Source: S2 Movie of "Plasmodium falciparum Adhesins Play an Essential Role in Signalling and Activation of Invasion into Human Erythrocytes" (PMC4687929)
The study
The authors examine the cytoplasmic tails of Plasmodium falciparum adhesins, proteins with which merozoites (the invasive form of the malaria parasite) bind human red blood cells. Using PfRh4 as a model, they replace or mutate its tail and test growth and invasion.

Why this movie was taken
It is one of four movies of PfRh4 tail lines. The line here, Rh4-AMA1 tail (W2mef strain), has the PfRh4 tail replaced by that of AMA1, another parasite protein. Erythrocytes were treated with neuraminidase, which blocks parasite ligands that need sialic acid, so merozoites must rely on PfRh4 binding to its receptor CR1. Live imaging at 37°C of a settled monolayer of infected and uninfected erythrocytes; single greyscale panel, no fluorescent marker described. The printed clock runs from -1.00 s to 93.50 s; the paper does not define time zero. Methods give 4 frames per second, but 304 frames over this clock average about 0.3 s each. No scale bar is visible in the two frames seen.

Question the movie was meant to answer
How do merozoites with this replaced tail behave around neuraminidase-treated erythrocytes, and how do the erythrocytes respond to contact?

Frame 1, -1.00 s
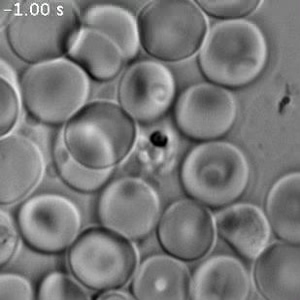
At the centre, a mature schizont appears to have opened, or to be opening, with its merozoites still beside the remnant. The dense dark mass is haemozoin, the crystallised haem left from haemoglobin digestion, and the pale granules clustered beside it are probably merozoites. I see no clear host-cell rim around them, which favours egress having already happened, though one frame cannot exclude a schizont about to rupture.

Merozoites survive only minutes outside a cell. In wild-type parasites, known steps are weak surface attachment, reorientation of the apical end, release of adhesins from micronemes and rhoptries, then a tight AMA1–RON2 junction through which an actomyosin motor drives entry. Erythrocytes often buckle during the early contacts. PfRh4 acts before the junction by binding CR1. Neuraminidase has removed the sialic acid that alternative ligands need, so this step now rests on PfRh4, here carrying AMA1's cytoplasmic tail. The test is whether that tail can support whatever the native one does inside the parasite.

The neighbouring erythrocytes are possible targets within a cell's width. Most are smooth and rounded, giving a resting baseline, but two features are already there. The erythrocyte just above the remnant carries a ring-like profile beside its dimple: an earlier intracellular parasite, a merozoite already attached, or a membrane dimple. A small oval body also lies over the left margin of the lower cell in the overlapping pair. The angular cell farther off was already misshapen.

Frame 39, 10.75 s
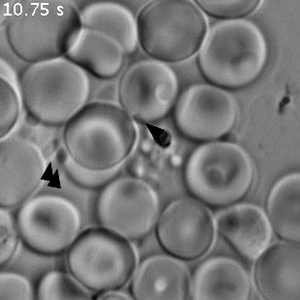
Merozoites are now dispersing and testing nearby erythrocytes, and one target responds abruptly. At 3.5 s an arrowheaded merozoite reaches the overlapping pair; by 4.0 s a crease has appeared in the dimple beside it, and the lower cell begins to pull its left margin inward, leaving outside a small oval body that had lain over that edge. The merozoite then works across to this margin by about 6–6.5 s. The dimple is round again by 8.5 s, but the margin stays withdrawn through 10.75 s, so the membrane smooths without the cell regaining its place. A contact-induced deformation fits best, though tilting or sliding beneath the partner could look similar.

The authors' arrowheads next mark two merozoites beside this left margin and a third near the upper neighbour. The oval body on the left was already present at the start, so some merozoites had probably dispersed by then, which strengthens the case for earlier egress. The granules around the haemozoin have also loosened.

If the buckling is merozoite-driven, the AMA1-tail parasites can still engage a neuraminidase-treated cell strongly; whether this reflects PfRh4–CR1 binding cannot be seen. No entry is evident yet.

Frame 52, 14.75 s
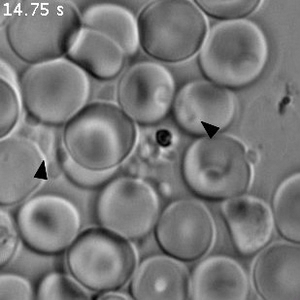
Two merozoites are now sampling erythrocytes to the right of the haemozoin, and one cell answers abruptly. A small dark body, unmarked by the authors, slips from the crevice between two cells along the outer margin of the lower one over about 2 s, then stays put. Between 12.75 and 13.5 s, soon after it arrives, that erythrocyte tilts or buckles: its dimple becomes lopsided and its rim flattens beside the body. It also separates from the angular cell below, which reshapes, perhaps just from losing that contact. Such speed suits membrane buckling at an attachment site, though a shift in the cell's tilt would look similar.

The arrowheaded merozoite instead travels round one cell's edge and crosses to the face of its neighbour, which deforms little. That suggests weak, reversible adhesion; whether it glides or is carried passively is unclear.

So early attachment and probably a host response occur with the AMA1 tail. Neither merozoite has visibly entered, and the overlapping pair on the left stays quiet.

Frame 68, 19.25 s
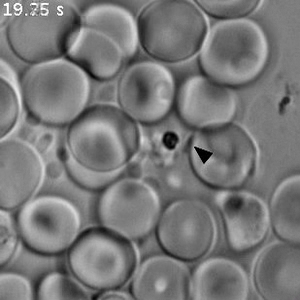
The arrowheaded merozoite transfers from one erythrocyte to the next, and the recipient deforms within about a second. It moves to the lower rim of the small cell by 15.75 s, where a short crease runs inward from the contact at 16.5 s, so this host does respond briefly, more than I credited earlier. The merozoite then bridges the gap between cells and reaches the lower cell's margin by 18.25 s.

Between 18.25 and 19.0 s that cell shifts and tilts abruptly: its central dimple distorts and its edge presses against the small cell, flattening it. Such speed suits the merozoite pulling on a pliable membrane, but the body on the opposite margin could equally be responsible, or the two together.

Adhesion looks strong enough to transmit force yet still reversible, probably before any tight junction. The merozoite remains at the margin at 19.25 s, and I see no entry. Bodies beside the left-hand cells also remain outside.

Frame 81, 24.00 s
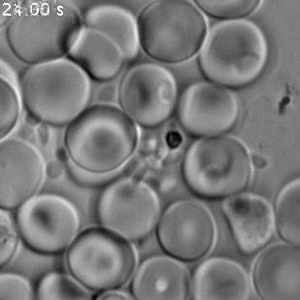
The erythrocyte that buckled is now recovering, and contact on its two sides changes as it does so. The arrowheaded merozoite stands as an oval body outside the near margin at 20.5–21 s. Between 21 and 22 s the cell drops away from the small cell and its dimple becomes more central, while the flattened small cell rounds up. Elastic recoil of the membrane skeleton after pulling eases would fit this, as would settling after a tilt. That merozoite is then lost from view, having detached or been hidden; about a second is too short to infer entry.

On the opposite margin, the other body goes from lying flat against the rim to protruding, yet stays attached, so the host has probably unwrapped from it without internalisation.

By 24 s another probable merozoite from the remnant has reached the erythrocyte below, at a small notch in its margin, perhaps the start of a new contact.

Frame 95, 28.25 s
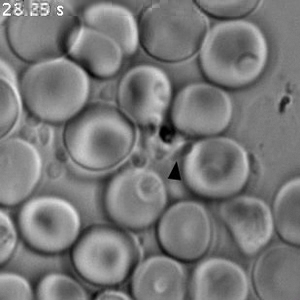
The contact suspected beneath the remnant becomes a strong host response. At 24.75 s that erythrocyte is drawn into a point toward the dark bodies on its margin; it then shifts toward them and its near edge turns ragged. By 26.75 s a rounded outline forms just inside the margin, and by 27.75 s it is a distinct ring with granular contents. The ring is wider than a merozoite should be, so it is probably a membrane pocket drawn around one. It could also be a merozoite trapped under a cell that slid over it. Formation within about 2 s is faster than normal internalisation, which averages 10–11 s (PMC4344246), so I read wrapping, not entry.

The erythrocyte above the remnant joins in from 27.25 s: it narrows, and its lower end puckers where small dark bodies touch it. Near-simultaneous responses in separate cells favour merozoite-driven deformation over chance tilting. In the overlapping pair, the lower cell begins to withdraw farther beneath its partner, leaving two bodies outside its left margin.

The authors' arrowhead returns by 26.5 s, marking a merozoite against the previously buckled cell, perhaps the one I lost. On that cell's far side, the protruding body lies flatter again, suggesting renewed wrapping.

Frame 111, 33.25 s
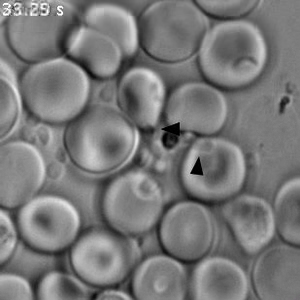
Erythrocyte wrapping now extends to a second target. The arrowheaded merozoite lies along the margin of the previously buckled cell until about 32.25 s; by 33.25 s a small rounded outline sits just inside that margin, where the arrowhead now points. The merozoite is probably in a membrane pocket or lying over the rim. About a second is too brief to call this entry.

In the same second, the erythrocyte above the remnant draws into a pear shape, tapering to the dark bodies at its tip, which the authors now mark. The small cell beside it shifts toward it and flattens or dents near the haemozoin. Merozoites pulling on membrane would explain both, though shoving between neighbours may contribute.

The ring in the cell below persists but becomes smaller and darker inside, consistent with a pocket tightening around a merozoite; internalisation remains unproven. On the buckled cell's far side, its rim draws away from the other body, so that contact is apparently loosening. AMA1-tail parasites are therefore still provoking strong deformation, without clear entry.

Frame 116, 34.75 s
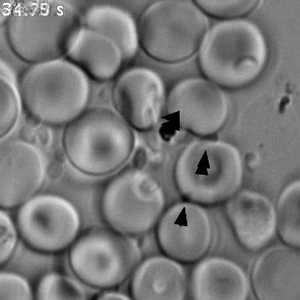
The previously buckled erythrocyte is releasing its merozoite: the small rounded outline inside its near margin disappears between 33.5 and 34.0 s, and a dark body then shows outside, between this cell and the small one. The dimple re-centres over the same second. So that was a transient pocket or a merozoite lying over the rim, not entry. On the far side the other body now stands clear of the membrane, so that attachment has probably broken.

The pear-shaped cell goes the other way. From 34.25 to 34.75 s its tapered tip rounds out, the dark bodies there fade, and a creased oval outline appears just inside the margin, where the arrowhead follows. A merozoite is probably being wrapped, or has slid onto the cell's face. This outline is separate from the ring this cell has carried from the start, which now shows as a small loop farther from the tip.

Contacts continue elsewhere: an arrowhead marks a dark body beneath the buckled cell, while the dark merozoite between the large left cell and the cell below, already there for several seconds, turns to show an oval profile without entering either host. The lower cell's ring persists with little change, making it the longest-held contact among those begun in this recording, though entry is still unproven.

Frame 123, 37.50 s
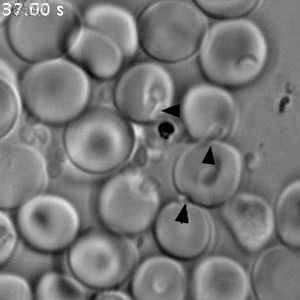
Three merozoites now indent separate erythrocytes, while the longest-held contact begins to open. The merozoite trapped between the small cell and the previously buckled one stays a flattened dark body until 35.75 s. By 36.5 s the small cell has shifted away from the haemozoin, and a curved fold cuts into its lower margin around that body, suggesting partial wrapping. Over the same interval the buckled cell notches beside the merozoite beneath it, and its dimple skews into a slit. Contact at either edge could cause that, so this host is responding again after recovering.

The formerly pear-shaped cell rounds up, yet the creased outline persists inside its margin, so its merozoite probably remains in a surface fold as the wider pull relaxes. At 36–36.75 s this fold and the older ring lie against each other as two joined loops, and by 37 s they can hardly be told apart.

In the cell below, the ring loses its closed outline by 36.5 s, and granular material lies at the margin, partly outside. That weakens the idea of a tightening pocket and favours unwrapping. AMA1-tail merozoites keep provoking reversible deformation, with no clear entry.

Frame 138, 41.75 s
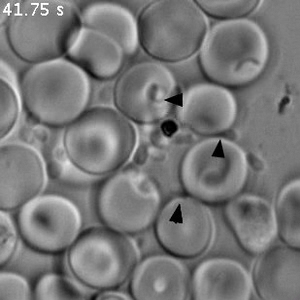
The small erythrocyte goes through a full cycle of wrapping and recoil, and the merozoite ends up outside. At 37.75 s an elongated body lies in the fold of its lower margin. The cell then narrows and swings round, its lower side dented until about 40.25 s, and within half a second it springs back to a smooth oval. By 41.75 s a dark body sits between it and the buckled cell, so this contact bent the membrane strongly without entry, probably before any stable junction.

The buckled cell shifts away and its notch smooths out; the merozoite beneath is no longer distinct. Its far-side body again touches the rim, so my earlier "broken" attachment was premature.

The cell above the remnant rounds further, but its crease becomes a compact pit by 41.75 s. Because this pit lies where the arrowheaded merozoite's fold met the older ring, either could account for it. A dark body also appears outside its margin from 40.25 s. The lower cell keeps its pit, so unwrapping there has stalled. In the overlapping pair, the lower cell starts to re-emerge from beneath its partner after about 39.5 s and closes in on the upper of the two bodies at its left margin.

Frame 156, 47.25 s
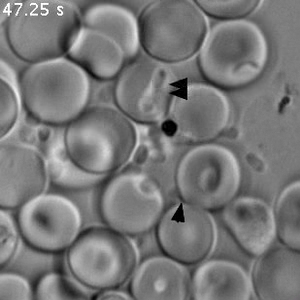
The erythrocyte above the remnant is being deformed progressively. Its compact pit lengthens into an oval pocket by 43.5 s, pinches in the middle, and from 44.5 s separates into a small ring at one end and a dark body at the other. By 47.25 s a fold links the two, and the authors add a second arrowhead. Because this cell carried a similar ring before any filmed contact, the pinching need not show a new entry: the older ring and one mobile merozoite may simply be parting, or two merozoites may share the fold. Which profile is the original one cannot be followed through the merger.

The small cell swings toward this neighbour and loses its shaded dimple by 43.5 s, either tilting or being pulled.

The buckled cell holds steady until a dark body becomes distinct beneath it at 45.5–46.5 s. Within the next second it lurches toward that arrowheaded contact and its dimple narrows to a slit, suggesting renewed pulling. The far-side body stays behind, so its adhesion was probably weak. The lower cell's pit persists but becomes smaller and smoother, without clear entry. In the overlapping pair, the lower cell keeps spreading back over its left side and already overlaps the upper body there, which itself moves little.

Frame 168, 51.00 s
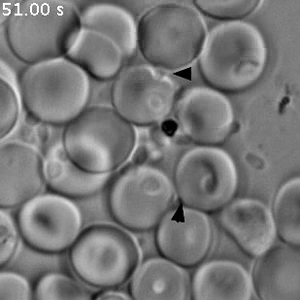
The two profiles on the erythrocyte above the remnant part. The joining fold stretches as the dark body reaches the far margin by 48.5 s, then collapses by 49.25 s, leaving a bright-edged notch around that body. The fold's deepening therefore did not carry that merozoite inside. The ring stays behind and is isolated and crisp by 51 s. This cell already showed a ring of this kind when filming began, so it is probably not a parasite that entered in these few seconds; an older intracellular parasite, a held merozoite or a surface dimple all remain possible.

The lower cell lurches toward the buckled cell between 50.5 and 51 s, closing membrane around its open pit to give a complete ring. The ring moves less than the cell does, so sliding over a merozoite or renewed wrapping fits better than sudden entry. A body at the arrowheaded contact between these cells may be pulling both.

The small cell's dimple returns by 48 s as it relaxes, though bodies remain at its edges. In the overlapping pair, the spreading lower cell passes over the pale body at its left edge between 48.5 and 49.75 s, and the body now shows as a ring. That body was resting outside the cell for many seconds and hardly moves, so the host has covered it; the parasite has not driven in.

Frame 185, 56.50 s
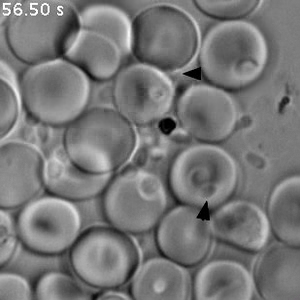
The previously buckled erythrocyte folds sharply around the arrowheaded merozoite, then recovers with a small body apparently inside its outline. At 52 s a dark body sits in the crevice between three cells. By 52.75–53 s a crease runs from that contact into the dimple, beside a small oval profile. The crease leaves the margin by 54.5 s, and at 56.5 s the cell is round, with a compact body just inside its lower rim. Strong buckling followed by relaxation can precede invasion in wild-type parasites, but the merozoite may equally have slid onto or under the cell; a few seconds cannot establish entry.

The lower cell moves away, and its ring ends up crisp but touching the margin, still compatible with an open pocket.

On the cell above the remnant, the notch shrinks and the rim smooths by 56.5 s, so that merozoite has probably been released. The ring persists there unchanged in kind, as expected of a structure older than these contacts. The overlapping pair's lower cell spreads farthest at about 54 s, when its ring blurs, and the ring is clear again by 55.5–56.5 s as the cell settles back; the blur therefore reflects the cell's tilt over a stationary body, not loss of contact.

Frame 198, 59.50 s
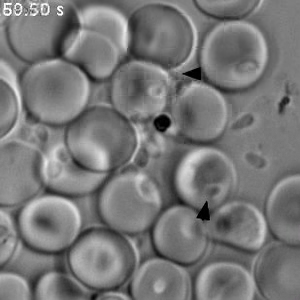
The small erythrocyte breaks from one contact as the previously buckled cell deforms again around its arrowheaded merozoite. In the last half second or so, the small cell jerks toward the haemozoin, leaving the body on its outer edge standing free as a smooth oval. Pulling by a merozoite on its inner side would fit, as would recoil after the outer adhesion failed.

The buckled cell begins to narrow, its dimple becomes lopsided and the rim facing the remnant thickens, while a curved fold sharpens around the body inside its lower margin. The host is therefore still bending or tilting, and the merozoite is probably in a surface pocket; early entry remains possible.

In the lower cell, the crisp ring stretches into a fold open toward the margin, which argues against a sealed vacuole. The cell above the remnant keeps its compact ring, still ambiguous but no newcomer. In the overlapping pair's lower cell, a second small, dark ring becomes distinct beside the first from about 57–58 s. It lies where the upper of the two earlier bodies was covered, so the cell is again displaying a body beneath or upon it rather than a fresh arrival.

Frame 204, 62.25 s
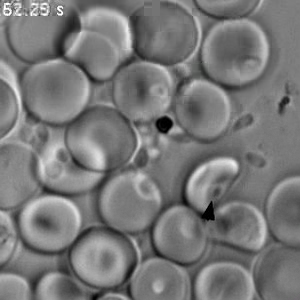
The previously buckled erythrocyte now makes the strongest deformation so far, folding from a round disc into a cup with its arrowheaded merozoite at the mouth. It narrows steadily from about 60.5 to 61.5 s, then the side away from the remnant collapses abruptly between 61.75 and 62.0 s, leaving a thick curved rim opposite an almost straight edge. The merozoite stays compact and dark beside that edge. Local pulling or wrapping that bends the whole membrane skeleton fits best, though part of the change may be the cell tilting edge-on. The merozoite's place at the open side favours surface contact over completed entry, but early invasion cannot be excluded.

The small cell first leans over the haemozoin, then swings back after 61.75 s. Its dimple moves inward and an elongated body shows beneath its margin, suggesting a failed or loosening contact.

The ring above the remnant and the lower cell's open fold persist nearly unchanged. The overlapping pair's two rings become clearer but keep the positions the bodies held before the cell covered them, so they give no evidence of internalisation.

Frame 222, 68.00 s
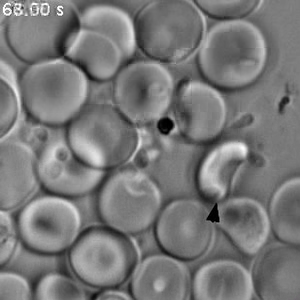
The previously buckled erythrocyte keeps curling, from a cup into a deep crescent, while its merozoite shifts along the open side. The merozoite is a small oval profile near that edge at 63.25 s, lies at the lower end of the mouth by 65.25–66 s, and is indistinct at the hooked tip by 68 s. That mobility favours a surface-bound merozoite dragging or being carried by membrane over one sealed in a vacuole, although it could now be hidden in the fold. The bending has lasted about 6 s without recoil, longer than earlier episodes; sustained pulling could explain this, as could the cell settling edge-on. Its opposite end reaches the far-side body by 64.25 s, so that merozoite may add to the pull.

The small cell narrows and creases beside the haemozoin by 68 s, suggesting renewed contact there. In the lower cell, the pocket collapses to a curved crease, probably unwrapping its merozoite. The ring above the remnant loses contrast only where compression smears that area, so no change in it can be claimed. The overlapping pair's two rings persist.

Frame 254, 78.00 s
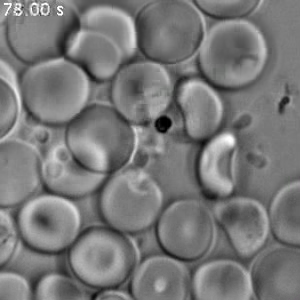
The previously buckled erythrocyte stays curled, now about 16 s without recoil, while the small cell beside it bends again. As the curled cell turns more upright, its upper end draws away from the far-side body, leaving a clear gap by 74.5 s. Continued pull from that contact therefore cannot explain the sustained bend. A hidden merozoite could maintain it, as could the cell standing edge-on; none is distinct at the lower tip, and the authors' arrowhead is gone by 73 s.

The small cell's hollow beside the haemozoin eases by about 70 s, then its inner side becomes concave again by 76.5 s, most clearly at 76.75 s, and is already shallower at 78 s. This resembles its earlier folding near the haemozoin, but no merozoite is clear in the hollow, so tilt remains possible.

The ring above the remnant is crisp at 74.5 s and keeps its place beside the dimple. A stable object such as an older parasite or a held merozoite fits; the ring does not mark entry during the movie, since one like it was there at the start. The overlapping pair's two rings persist, and the lower cell retains a granular pit at its margin, still without clear entry.

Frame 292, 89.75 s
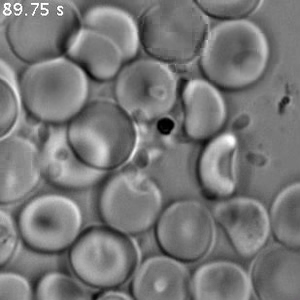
The erythrocytes have entered a quieter phase, in which contacts persist but strong new buckling has stopped. Above the remnant, the ring is distinct again by 82 s and keeps its place beside the dimple. Its stability is what a structure present from the start would show, so it is weak evidence for any entry filmed here. A second body now indents or overlaps this cell's lower margin without moving inward.

The small cell's hollow side is nearly straight by 79–81 s, dips slightly at 82–83 s and then changes little, so that bend was shallow and largely reversible. The curled cell is unchanged after nearly 28 s, and the two free bodies beside it stay put, apparently no longer engaging a host. The lower cell's pit stays open at its margin. In the overlapping pair, the lower cell draws its left margin inward at about 85–86 s, and the edge now crosses the paler of the two bodies while the body stays where it was. A host edge sliding over a fixed body explains these rings better than internalisation.

In wild-type infections, echinocytosis (a spiky, shrunken host) begins on average 31–38 s after internalisation (PMC4344246); no host does so here, leaving entry unconfirmed.

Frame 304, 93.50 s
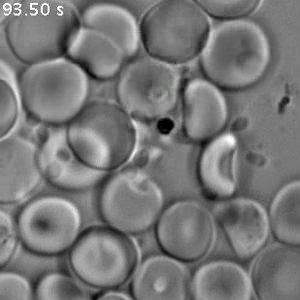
The erythrocyte above the remnant makes one last small response while the other contacts hold steady. Between 91.0 and 91.75 s it shifts slightly toward the haemozoin, and the body notching its lower margin gives way to a thicker, darker rim. The cell has probably slid over that merozoite or drawn membrane around it; under a second is too brief for entry. The separate ring roughly keeps its place in the cell despite the shift, so it is held by this host. Because a similar ring was there at -1.00 s, it is better read as an older parasite, an early-attached merozoite or a dimple than as a new invasion.

The curled cell has not recoiled, and the lower cell's pit stays open. In the overlapping pair, one body remains within the lower cell's outline and the paler one lies at its edge. No host has become spiky. AMA1-tail merozoites thus attach to and probably strongly deform neuraminidase-treated cells, but completed invasion, and PfRh4–CR1's part in these contacts, remain unproven here.

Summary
A burst schizont, marked by its haemozoin, surrounds neighbouring erythrocytes with merozoites at -1.00 s. In wild-type parasites, adhesins bind the host and actomyosin force deforms its membrane before a tight junction and entry. Here erythrocytes repeatedly bent near merozoites and usually recoiled: the lower cell of the overlapping pair from 3.5–4 s, the buckled cell from about 13 s until its lasting curl after 61.75 s, the cell below the remnant from 24.5 s, the cell above it from 27.25 s, and the small cell at 36.5–40.5 s.

Two structures look like entry but probably are not. A ring beside the dimple of the cell above the remnant is already visible at -1.00 s, and a similar, crisper ring sits at nearly the same place at 62.25 and 93.50 s. Between 37 and 44 s it merges with a merozoite's fold, so identity through that gap is uncertain, but it gives no good evidence of new entry. In the overlapping pair, the lower cell withdrew beneath its partner by about 31 s, then spread back over two bodies lying outside it (upper by 43 s, paler one by 49.75 s). Its edge crossed the paler body again at about 85 s, while the bodies hardly moved.

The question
The movie answers partly. Merozoites with the AMA1 tail attach to neuraminidase-treated erythrocytes, shift between them and stay in contact for seconds to over a minute. Hosts respond with notches, pockets and whole-cell bending, usually followed by relaxation (28.25, 41.75 and 62.25 s). Merozoite pulling explains this best, though tilting and collisions contribute. In other work, W2mef merozoites, which rely on EBA175, mostly deform neuraminidase-treated cells only weakly (PMC4344246), so the strong bending here is compatible with PfRh4 being used, without showing it.

I see no convincing entry: bodies remain outside and the lower pit stays open. Internalisation normally takes 10–11 s, and echinocytosis starts 31–38 s later after about 92% of W2mef invasions (PMC4344246); no host here is spiky at 93.50 s, although an entry after about 55 s might not yet have shown it. The paper's native-tail movie (S4) makes a useful contrast. Its authors report weaker deformation yet invasion, and one target there, with small rings from about 32–38 s, rounds into a compact sphere by about 56 s. No host here does that. One recording of each line cannot give rates, and without receptor blocking PfRh4–CR1's part stays unknown.

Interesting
1. The ring present at -1.00 s in the cell above the remnant may be an earlier intracellular parasite, a merozoite already attached or a membrane dimple. In the S1 and S4 movies the schizont is intact at -1.00 s and opens near time zero, whereas here no host rim is visible at -1.00 s, so earlier egress and attachment are possible. I am fairly sure the ring predates the contacts filmed, unsure what it is. A DNA dye with a host-membrane label and confocal stacks would tell.

2. An upper-right erythrocyte, away from the remnant, carries an internal crescent or pit that changes shape (-1.00, 28.25, 41.75 and 93.50 s) with no obvious merozoite outside. It could be a motile ring-stage parasite or a flickering dimple; my confidence is low. Fluorescent parasites and longer imaging would separate these.

3. The buckled erythrocyte stays curled for about 32 s after 61.75 s, whereas its earlier bends relaxed within seconds, and its far-side merozoite has let go. A hidden merozoite or an edge-on cell could explain this. The persistence is clear, the cause uncertain. Three-dimensional imaging would test tilt, and cytochalasin D, which abolishes strong deformation in other work (PMC4344246), would test motor force.

